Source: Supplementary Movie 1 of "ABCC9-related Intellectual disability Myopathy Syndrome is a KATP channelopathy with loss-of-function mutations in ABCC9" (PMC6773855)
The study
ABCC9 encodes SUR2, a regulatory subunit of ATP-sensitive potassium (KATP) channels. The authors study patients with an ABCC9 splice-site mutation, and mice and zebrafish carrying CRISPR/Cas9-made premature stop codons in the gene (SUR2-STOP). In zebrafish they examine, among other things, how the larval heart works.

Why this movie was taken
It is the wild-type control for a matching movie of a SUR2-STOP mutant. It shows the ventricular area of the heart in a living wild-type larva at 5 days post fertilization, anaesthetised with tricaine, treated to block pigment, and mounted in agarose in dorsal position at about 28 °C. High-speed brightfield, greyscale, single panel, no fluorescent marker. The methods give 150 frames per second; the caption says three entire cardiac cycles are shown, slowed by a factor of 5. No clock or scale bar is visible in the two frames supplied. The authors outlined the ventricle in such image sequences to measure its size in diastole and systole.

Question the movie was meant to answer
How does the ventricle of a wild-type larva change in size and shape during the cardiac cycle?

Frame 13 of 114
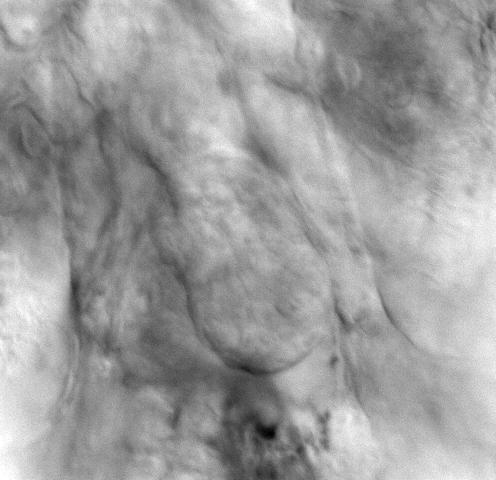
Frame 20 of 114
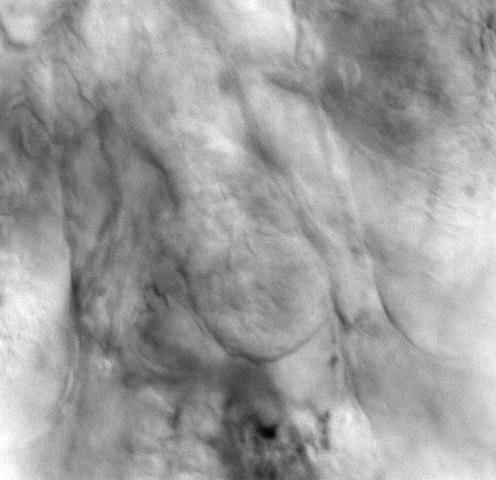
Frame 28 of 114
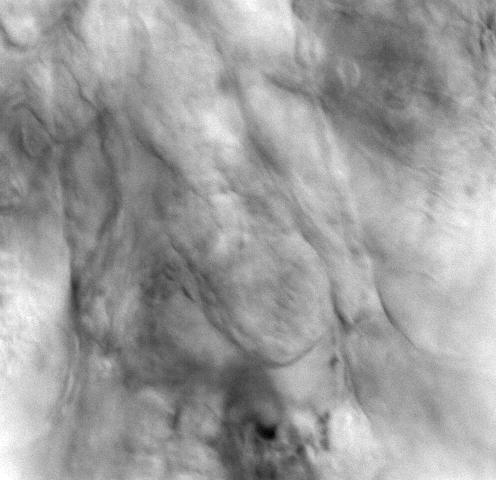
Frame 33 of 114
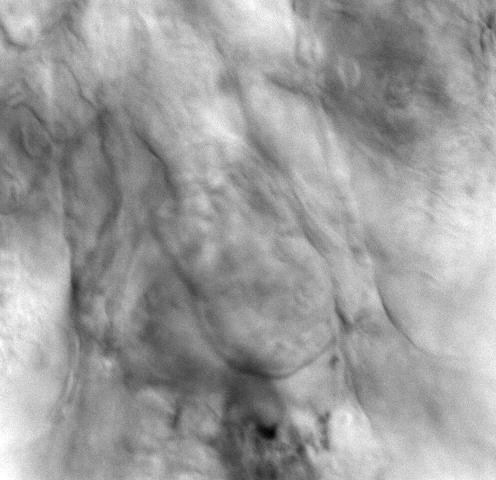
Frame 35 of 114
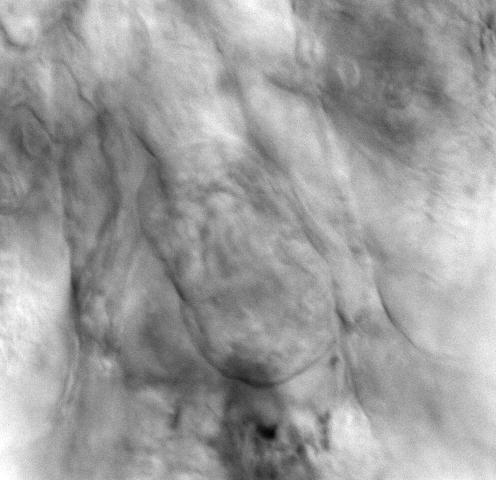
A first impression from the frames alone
The flank makes its deepest inward move after ejection has ended. Seen in all three beats: the free end is highest around frames 20-23, 58-61 and 96-99. The outflow tract then quietens and the free end slips back, yet the flank drops inward by about another tenth of the chamber's width, deepest near frames 30, 68 and 106. Minimum length and minimum width therefore fall about 40-45 ms apart if the rate is 150 frames per second. Inference: flank muscle may hold tension longer (post-systolic shortening), the relaxing heart may swing, or the atrium, darkest at about this time, may press on soft ventricular muscle or pull on the atrioventricular junction. The background does not predict this. It also matters for the measurements, because outlining the slimmest frame as end-systole would count a move that probably ejects little.

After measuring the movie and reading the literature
Larval ventricle is slimmest after it stops shortening
In all three filmed beats of one wild-type zebrafish larva, the ventricle wall facing the atrium makes a second inward move that ends about 45 ms after the chamber has stopped shortening, while blood outflow is fading; the cause was not tested.

The main limits come first. This is one larva seen in one plane; the cause was not tested, and the mutant comparison is inconclusive. Blood velocity, valves and depth could not be measured.

What is seen is clear. During ejection the ventricle shortens and narrows, and the flank beside the atrium then pauses for about four frames. As the free end begins to slip back, that flank makes a second inward move: 13.7 px after 17 px, about 9% of chamber width. It is deepest 45-48 ms after greatest shortening in 3 of 3 beats. The opposite wall hardly moves and the background is still.

Blood-cell flicker places the move between ejection and filling. In the outflow it peaks at frames 10-14, is still about 30% of peak above rest at frame 24, and is nearly at rest by frame 30. At the ventricular base it is already minimal. Strong filling begins only at frames 31-34. 'After ejection' is therefore fair for the second half of the move, while its first half overlaps fading outflow. A residual blood pattern near the base shifts towards the outlet in 3 of 3 beats without reviving that outflow.

The chamber lengthens 8-9% and narrows about 19%; in-plane rigid motion explains only 57-61%. Optical flow and ridge tracking disagree on the exact displacement, so these strains are approximate.

I favour reshaping of a relaxing, nearly closed chamber (about 40%). Against it, projected area falls by a tenth, so volume is constant only if depth grows, which is unseen. Atrial flicker also rises sharply as the move starts, so a push or pull from the atrium stays open (about 23%), although lower down the gap between dark atrium and flank widens. A roll in depth (about 20%) and late muscle shortening (about 13%) are not excluded.

The measurement concern has some support. The authors chose the frame of smallest area. Supplementary Fig. 8A shows this larva, and its 'systole' free end and width fit the late slim phase better than the end of shortening; one hand-read flank point falls between the two. Mid-flank narrowing is about 12% at the end of shortening and about 22% at the slim frame. Whether this biases the genotype comparison is unknown.

Shape change in isovolumic relaxation is known in the human ventricle, and subjective choice of systole is a known problem in zebrafish. Edge tracking in larvae reports no such lag in the passages read. What remains new is this timing, in one animal: probably a new example of known physiology.

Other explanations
(a) Atrium presses on, or atrioventricular junction pulls, the flank, about 23%. For: atrial region darkest (fullest) at frames 23-24, just before the move; atrial flicker peaks at frames 25-26; atrial material by the flank shifts about (+10,-12) px over frames 23-30. Against: atrial darkening was gradual from the start of ejection while the flank sat on its plateau; at y=320 the bright gap between dark atrium and flank widens during the move. The first reader's 'darkest at about this time' is about 6 frames early. Test needed: atrial silencing or a myocardial marker; not available.
(b) Three-dimensional roll or swing, about 20%. For: a second line separates along the flank at frames 26-31 and there is about 2 degrees of in-plane turn. Against: in-plane rigid motion explains only 57-61% and the opposite wall is fixed. Out-of-plane roll cannot be tested.
(c) Regional post-systolic shortening, about 13%. For: inward speed of about 2-3 px/frame equals or slightly exceeds the ejection maximum of about 2.2, and the paired lines diverge as thickening would. Against: no calcium, voltage or muscle marker; the second line may be a deeper edge.
(d) Drift, focus or splice artefact, about 2%: background fixed, no duplicated frames.
About 2% is left for other causes.

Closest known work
Nearest in this animal: PMC2291041 (opened, passages): video edge tracking of a small piece of ventricular wall in 2-5 dpf zebrafish, with outward motion faster than inward. Same preparation; no second inward move or length/width lag in the passages read.
Nearest in mechanism: PMC4002238 (opened, passages): human ventricle, notes small displacements during isovolumic relaxation (torsion, chamber shape change). Same kind of event; different species.
PMC6826023 (opened, passages): fractional shortening in embryonic zebrafish suffers from viewing angle, subjective choice of systole and regional wall motion. Same warning, not this timing.
PMC5679653, PMC10283270, PMC10060984 (opened, passages): zebrafish 4-D flow modelling, 4-D myocyte tracking, atrial loading; no such lag in the passages read.
PMC6838154 (abstract only): flow during human isovolumic relaxation is apically directed in normals; here residual blood drifts to the base.
Left as new: the measured 45-48 ms lag and second inward move of the atrial-side flank, 3 of 3 beats in 1 larva.

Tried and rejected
Drift or splice: rejected. Strong outflow throughout the late move: not supported, flicker falls steadily, but a partial overlap in its first half is not excluded. In-plane rigid motion as sole cause: rejected in 3 of 3 beats. Ventricular inflow before frame 30: basal flicker at frames 24-30 first looked like early filling; tracking showed the pattern drifting towards the outlet. Ridge tracks on upper and lower lines: discarded. A check returned no output; redone as checks. Mutant comparison: inconclusive. Eight literature searches found no report of this lag in larval zebrafish.

